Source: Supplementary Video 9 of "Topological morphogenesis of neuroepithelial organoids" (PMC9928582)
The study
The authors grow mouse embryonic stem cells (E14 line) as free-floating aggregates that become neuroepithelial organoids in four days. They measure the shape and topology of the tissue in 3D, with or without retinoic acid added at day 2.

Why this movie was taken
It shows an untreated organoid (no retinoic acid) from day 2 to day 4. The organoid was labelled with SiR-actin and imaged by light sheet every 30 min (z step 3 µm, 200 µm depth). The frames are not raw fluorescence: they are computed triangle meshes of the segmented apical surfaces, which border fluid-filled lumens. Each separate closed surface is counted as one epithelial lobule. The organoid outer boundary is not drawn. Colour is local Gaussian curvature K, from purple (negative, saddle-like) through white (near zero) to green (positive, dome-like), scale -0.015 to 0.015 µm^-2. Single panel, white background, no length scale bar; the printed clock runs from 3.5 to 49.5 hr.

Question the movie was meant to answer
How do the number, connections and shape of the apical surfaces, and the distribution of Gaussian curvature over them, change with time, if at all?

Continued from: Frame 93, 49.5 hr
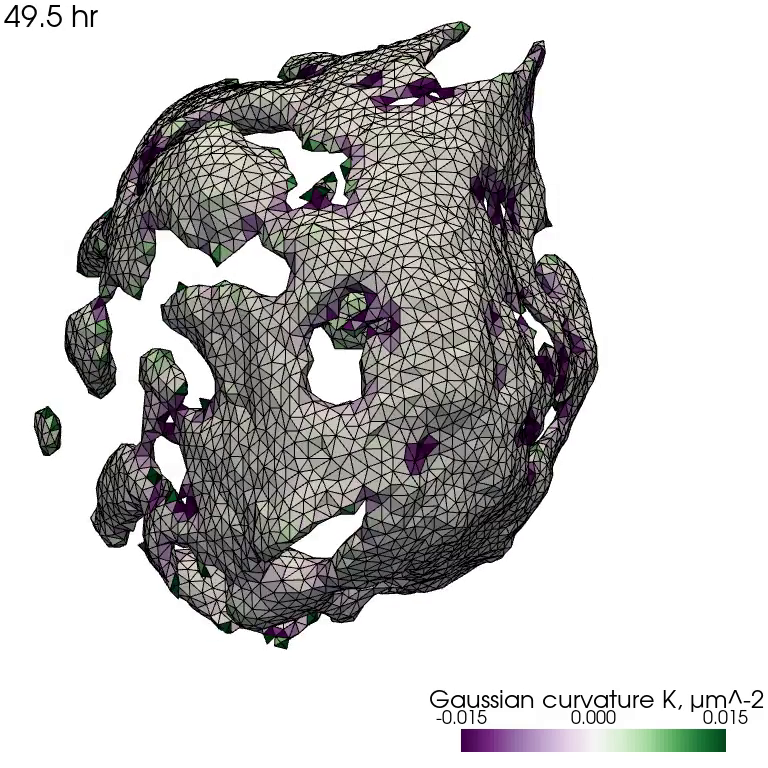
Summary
Mouse stem cells becoming neuroepithelium turn their apical faces toward fluid-filled lumens, and over two days these lumens joined into a largely continuous shell. At 3.5 hr there were dozens of separate, mostly dome-like surfaces. Fusion prevailed by 15.5 hr. By 21.5 hr the branches were also joining back onto the network, forming loops around windows that probably held columns of cells. From about 22 to 30 hr, many thin necks opened and closed repeatedly, and some near-closures recovered and widened; at 25.0-26.0 hr the organoid also shifted physically, so single-frame changes then are unreliable. Most remaining separate lumens in view joined from about 31 hr. Windows then shrank or closed, especially after 34.5 hr, leaving a broad perforated shell at 49.5 hr.

Cells probably remodelled junctions to join apical faces, and apical tension smoothed the openings. Pressure may contribute, but epiblast lumens fuse by cell motion with negligible pressure (PMC12238380). The meshes show neither cells nor forces, so these mechanisms are inferred. The organoid also grew: its projected outline roughly doubled in the companion rendering, and growth alone lowers lumen curvature. The left edge lost connections from about 42.5 hr and only partly relinked.

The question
The movie answers clearly in direction but only partly in number. Separate apical surfaces fell from dozens (3.5 hr) to a dominant connected surface with a few apparently separate or barely attached pieces (49.5 hr). Apart from a brief early loop, connections added loops from about 17 hr. Windows counted in this view rose from about 10 (21.5 hr) to roughly 12-18 for most of 27-43 hr, then fell to 7-9 by the end; their total area was already shrinking from about 28 hr. In the retinoic-acid companion, several separate, smooth, round-tipped lobules remain at the end.

Strong positive curvature fell steadily, from about 16% of the visible surface to 1%, ending at tips, fragments and some window margins. Strong negative curvature was not monotonic: about 9% at 3.5 hr, 2% at 9.5 hr, 5% through 15-25 hr, a peak near 12% at about 39.5 hr as windows narrowed into seams, then 5% as these smoothed. Near-zero surface rose from about half to 86%. Nothing shows through the windows, so the far half was probably not reconstructed, and thin links approach segmentation resolution; exact lobule and handle counts require the full 3D meshes. A companion rendering prints a clock 4 hr later for the same shapes, so elapsed times are safer than absolute ones.

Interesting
First, lumens fused within a shell. If the windows hold tissue columns, closing them would progressively separate inner from outer cells. I am fairly confident of the shell and unsure about the separation. Membrane labelling and cell tracking would show whether column cells withdraw, die or divide.

Second, thin necks had different fates: the rounded lobule's link to the arm shrank almost to a point at 26.0 hr, then became a stable limb by 30.5 hr. Neck width alone may not determine survival; local actomyosin or junction state could matter. I am moderately confident of the multi-frame reversals, such as the compact lumen's failed contact at 28-29 hr before it joined at 31 hr, and less of those around 26 hr. Finer imaging with ZO-1 and myosin reporters, plus local ablation, would test this.

Third, the left edge stayed fragmented while the central and lower-right regions sealed, and the initially rounded shell became asymmetric with pointed upper projections. The projections also appear in the companion actin recording, so they are real. The left edge is the dimmest and least sharp side of that recording, so failing segmentation may well explain its gaps, and confidence in a biological cause there is low. Multi-view imaging, repeated organoids and fate markers could distinguish these explanations.

